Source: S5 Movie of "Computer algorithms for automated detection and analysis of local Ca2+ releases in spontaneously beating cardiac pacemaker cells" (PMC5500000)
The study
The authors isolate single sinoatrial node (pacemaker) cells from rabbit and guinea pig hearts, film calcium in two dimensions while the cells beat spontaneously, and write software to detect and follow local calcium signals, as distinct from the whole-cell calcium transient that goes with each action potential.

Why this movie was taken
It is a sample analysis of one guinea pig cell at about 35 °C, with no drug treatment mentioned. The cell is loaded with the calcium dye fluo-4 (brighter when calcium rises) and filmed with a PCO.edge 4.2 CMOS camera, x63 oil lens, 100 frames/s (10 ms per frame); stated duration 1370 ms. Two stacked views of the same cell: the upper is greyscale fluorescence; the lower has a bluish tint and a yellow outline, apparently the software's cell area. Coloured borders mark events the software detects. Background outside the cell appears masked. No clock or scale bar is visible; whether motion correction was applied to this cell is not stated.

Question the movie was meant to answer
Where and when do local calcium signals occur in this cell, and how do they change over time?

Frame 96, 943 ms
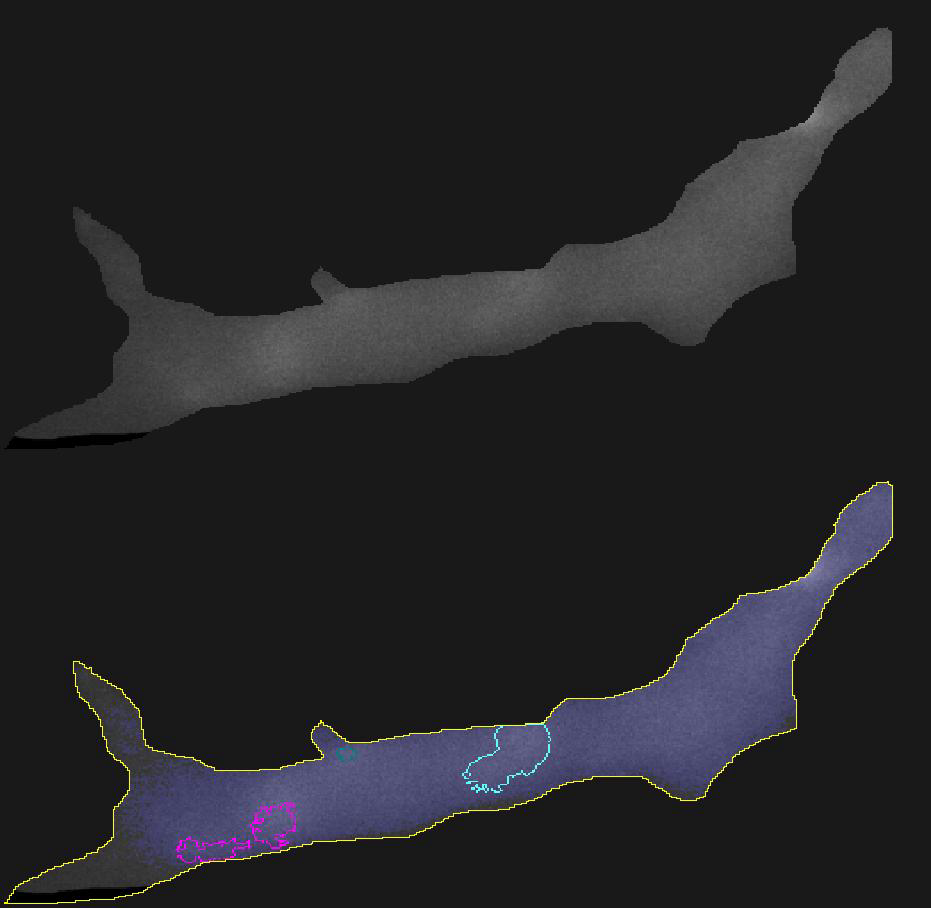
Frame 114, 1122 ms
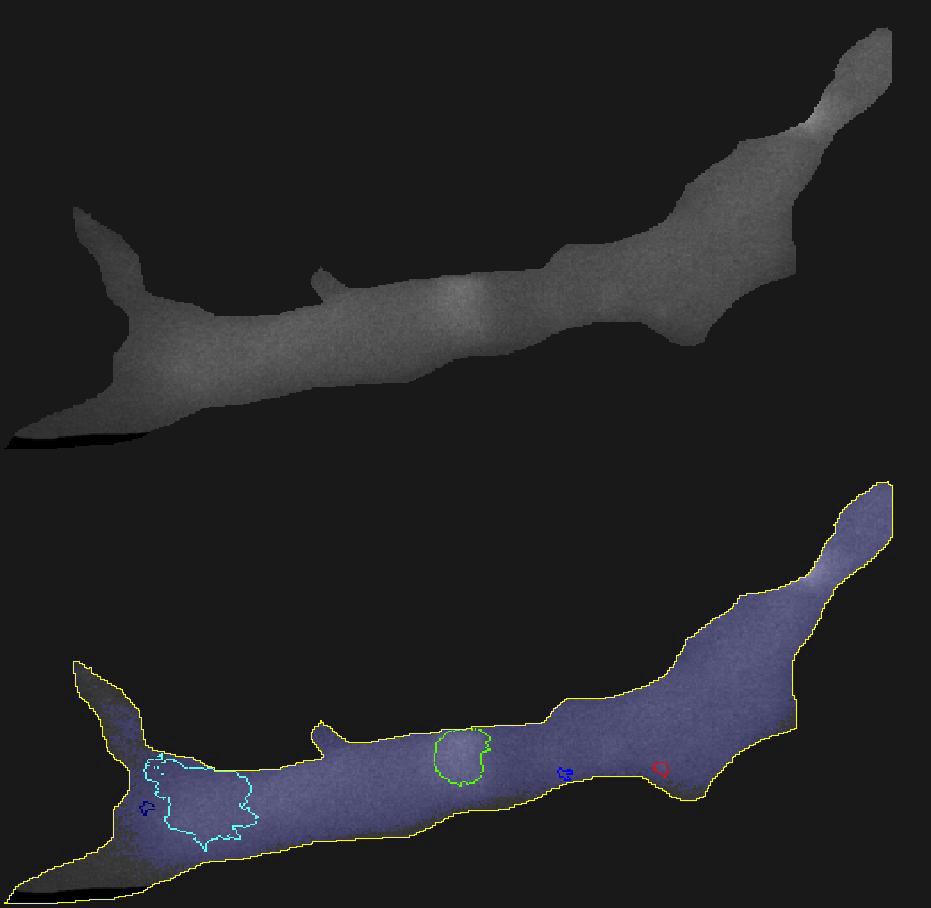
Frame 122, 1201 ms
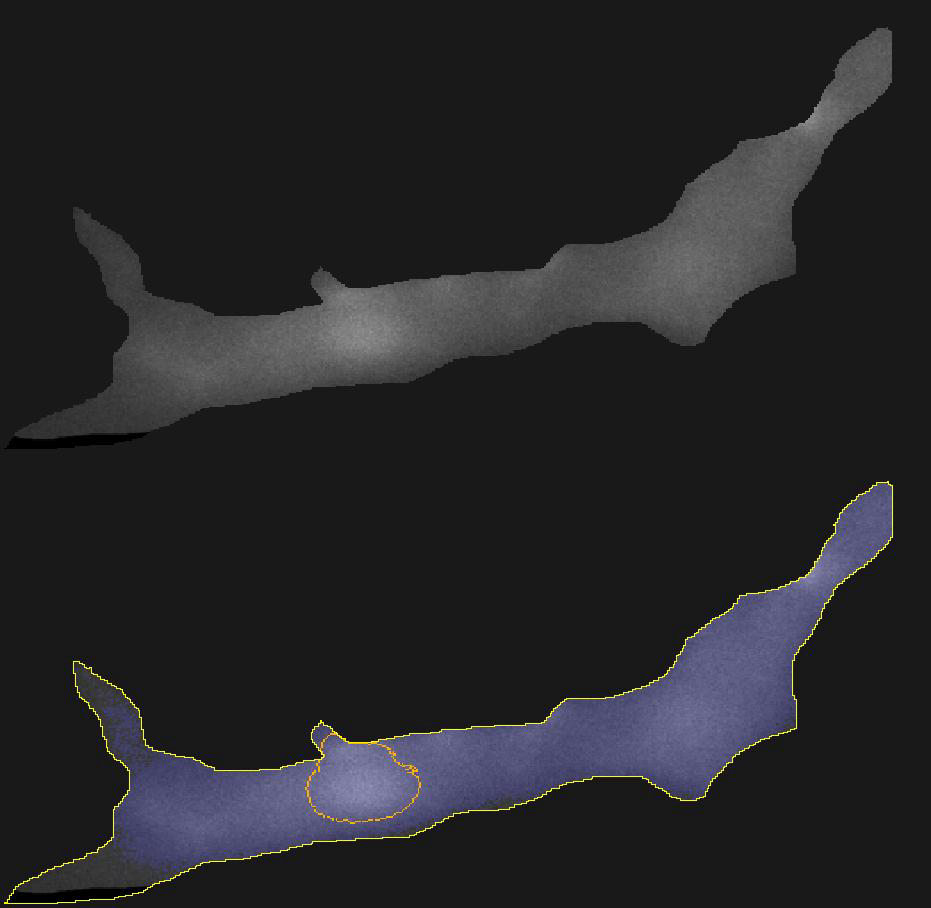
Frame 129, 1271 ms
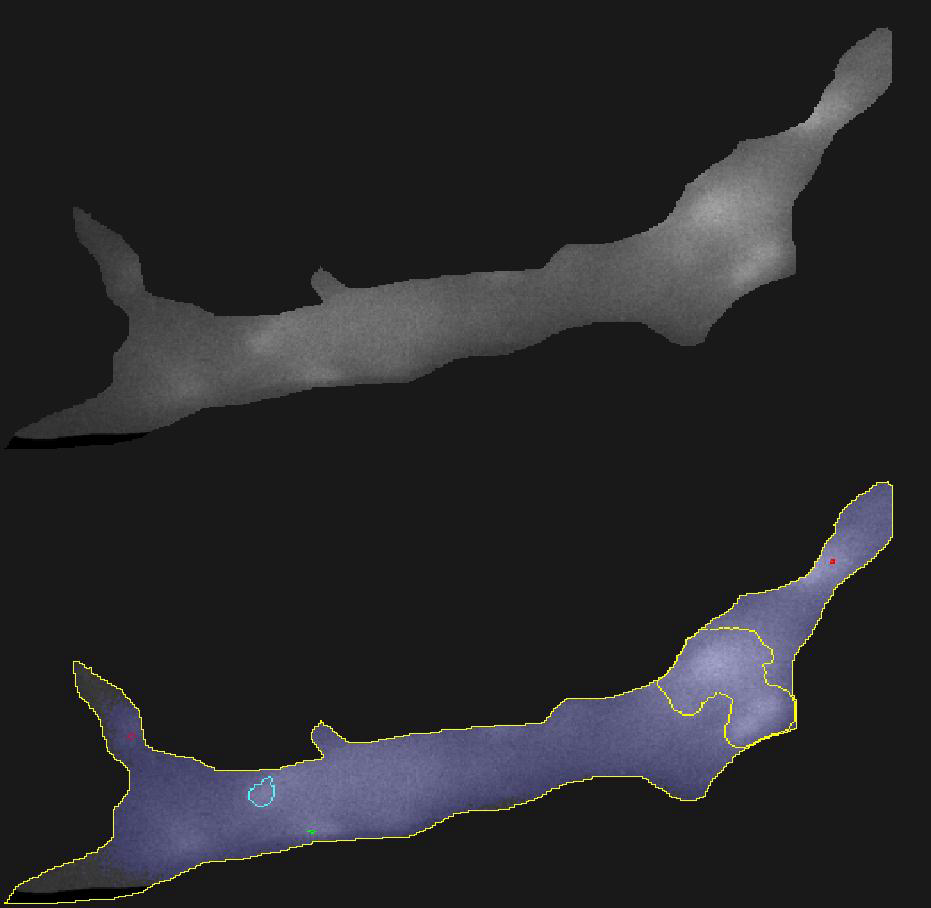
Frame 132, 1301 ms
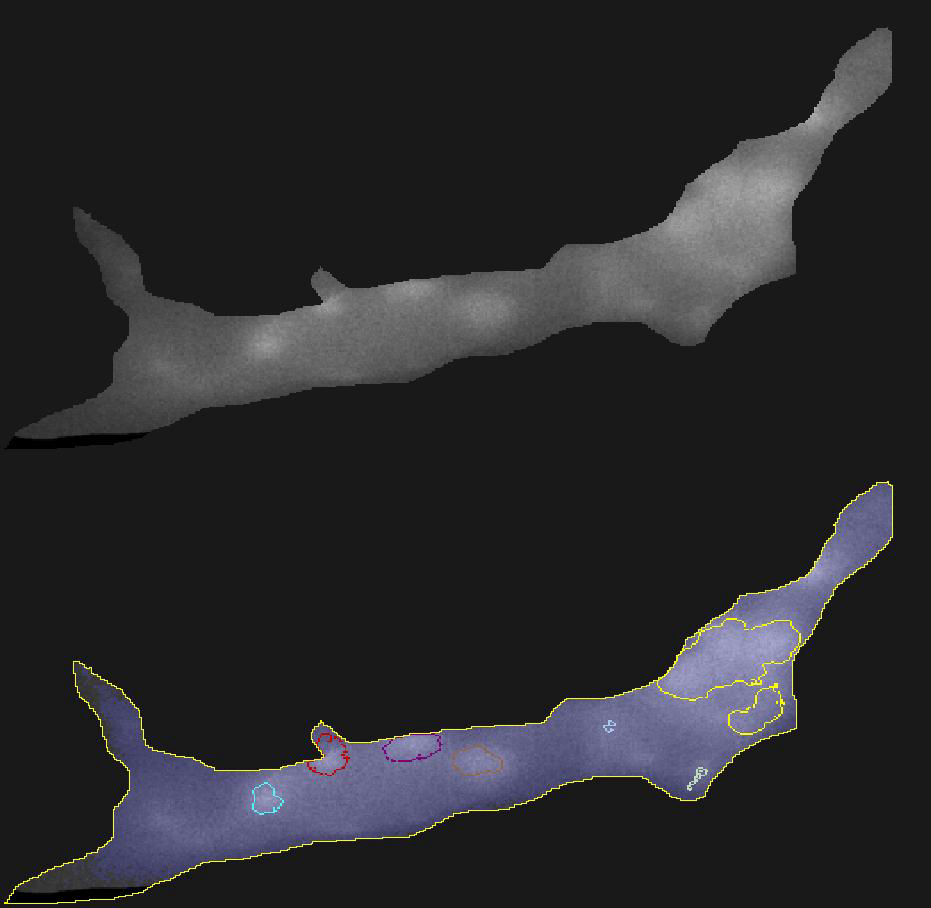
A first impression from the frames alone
Release marches along one margin in hops, then stalls before the broad end. Seen: a strong release begins on the fork side of the stub (1013 ms) and its bright core reaches the stub's base (1052-1062 ms). A separate spot lies just beyond the stub at 1042-1072 ms, a larger one farther along at 1092-1122 ms, and a small one farther still at 1132 ms. Together they advance by roughly a quarter of the cell's length in about 120 ms. No beat follows for another 200 ms. Inference: this may be hopping propagation between spaced clusters, aborted before the junction, which would make successive foci parts of one event. Independent firing in this order remains possible.

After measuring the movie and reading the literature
Calcium "march" along pacemaker cell: one possible hop
Four calcium releases that seem to hop along one edge of a single resting pacemaker cell do not form one chain, because 2 of the 3 apparent jumps begin while the space between is still quiet, and the first release is a short travelling wave of the kind the authors already show.

Between beats, pacemaker cells release calcium in small patches. The first reader saw four appear in turn along one edge of a guinea pig cell, and suggested that each lit the next, the run dying before the broad end.

First, the limits: this is one sequence in one cycle of one cell. The order cannot be checked for repetition, no calcium buffer was applied, and my statistical tests of order would miss a single real chain most of the time, so I do not use them.

The patches are real and in the stated order: A from frame 103, B from 104-105, C from 110, D from 114, over about 20-25 um in 110 ms. The decisive test is whether the gap brightens before the next patch fires. In 2 of 3 gaps it does not.

From A to B, the strip between them across the whole cell width was at baseline while B climbed to +27%, and stepped up only at frame 107. This holds for four choices of baseline. Against me, that strip creeps up 2% over frames 102-105; this is within its quiet variation and a remote strip does much the same. B also has a better antecedent: a weak spot near the opposite edge, born in the same frame as A, whose signal spreads across the cell to B. The same measurement sees that rise, so it can detect a link. That this spot caused B is inference.

From C to D, the strip was at its lowest when D began, with C's front 5-7 um away; D is also on the lower side.

From B to C a relay remains possible: the strip between was raised well before C fired, though C's centre was not.

The stall is doubtful as well. C's front continues along the edge until about frame 119, past the claimed stop, and later release appears farther right.

What travels here is continuous: A to the stub at roughly 80-100 um/s, C along the edge at 50-63 um/s. Fig 4 of the paper appears to use A itself as its example of propagation, and the text says that some releases act as small waves that die out. The cell has 184 detected releases in its one cycle, so successions in some direction are unsurprising, though I have not shown that this one is chance. S4 and S3, apparently one recording, show spreading releases whose order differs between their two cycles, by eye. Saltatory recruitment of neighbouring clusters already exists in sinoatrial models.

Verdict: patches and order confirmed; chain and stall not supported; one hop open. Low interest.

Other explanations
1. Full hopping chain A-B-C-D by calcium spreading through the gaps: about 3%. For: order and spacing. Against: 2 of 3 gaps quiet at onset; B's antecedent is born with A.
2. One relay, B to C only (1 of 3 hops): about 45%, overlapping with the best explanation. For: 42 px (3-4 um) apart; gap raised for about 5 frames before C. Against: C's own centre was -4% the frame before; B was already fading; this region had fired by itself earlier (birth x=458, f90).
3. Foci linked by something this dye movie cannot see (calcium too faint or out of focus, store or membrane signal): about 12%. Widefield, 10 ms sampling.
4. Artefact of motion, display or splicing: about 2%. Mask fixed and mean brightness smooth over f103-115; foci rise and fall separately and the software outlines them separately.
5. Geometric stall before the broad end: about 5%. C's front passes the claimed stop and later release enters x 530-570. C's pause near x=520 beside D could be local refractoriness (inference, one instance).

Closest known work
PMC5500000 (opened in full, source) is nearest: it shows release A as propagation and treats foci as separate LCRs; it tests no order or gap. Left as new: only the gap timing measured here, a negative result in one sequence.
PMC11592670 (opened by passages): sinoatrial LCRs as local wavelets with saltatory propagation among neighbouring release clusters, in model and reviewed experiments. Same concept as the first reader's inference, at neighbour-cluster scale, not 5-10 um gaps.
PMC5612473 (opened by passages): guinea pig sinoatrial LCRs are stochastic, mostly peripheral, with different characteristics each cycle; consistent with separate firing.
PMC10205181 (opened by passages): triggered saltatory recruitment of RyR2 clusters, rat ventricle.
PMC13754233 (not opened; search abstract only): fire-diffuse-fire over 1-2 um.

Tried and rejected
Population order tests are NOT counted as evidence, because of low power. Among 45 detected shaft releases (f35-125), rightward share of close pairs was 45/102 (null 0.50, p=0.95) and the longest rightward chain 8 against null mean 7.1 (p=0.35). With 1 injected 4-step chain these tests detect it only 15% and 3% of the time; with 6 chains, 62% and 20%. The space-time clustering test (p=0.88) had power 0.20-0.47. So a single real chain would usually be missed; chance order is plausible given 184 LCRs per cycle, but not shown. At other thresholds or in late diastole: rightward 75/169, 54/118, 43/88, 31/65, 31/59, none significant.
S4 kymograph is partly contaminated by contour colours and has about 60 distinct frames; S3 is cleaner. 7 literature searches found no paper on ordered margin-hopping in sinoatrial cells.

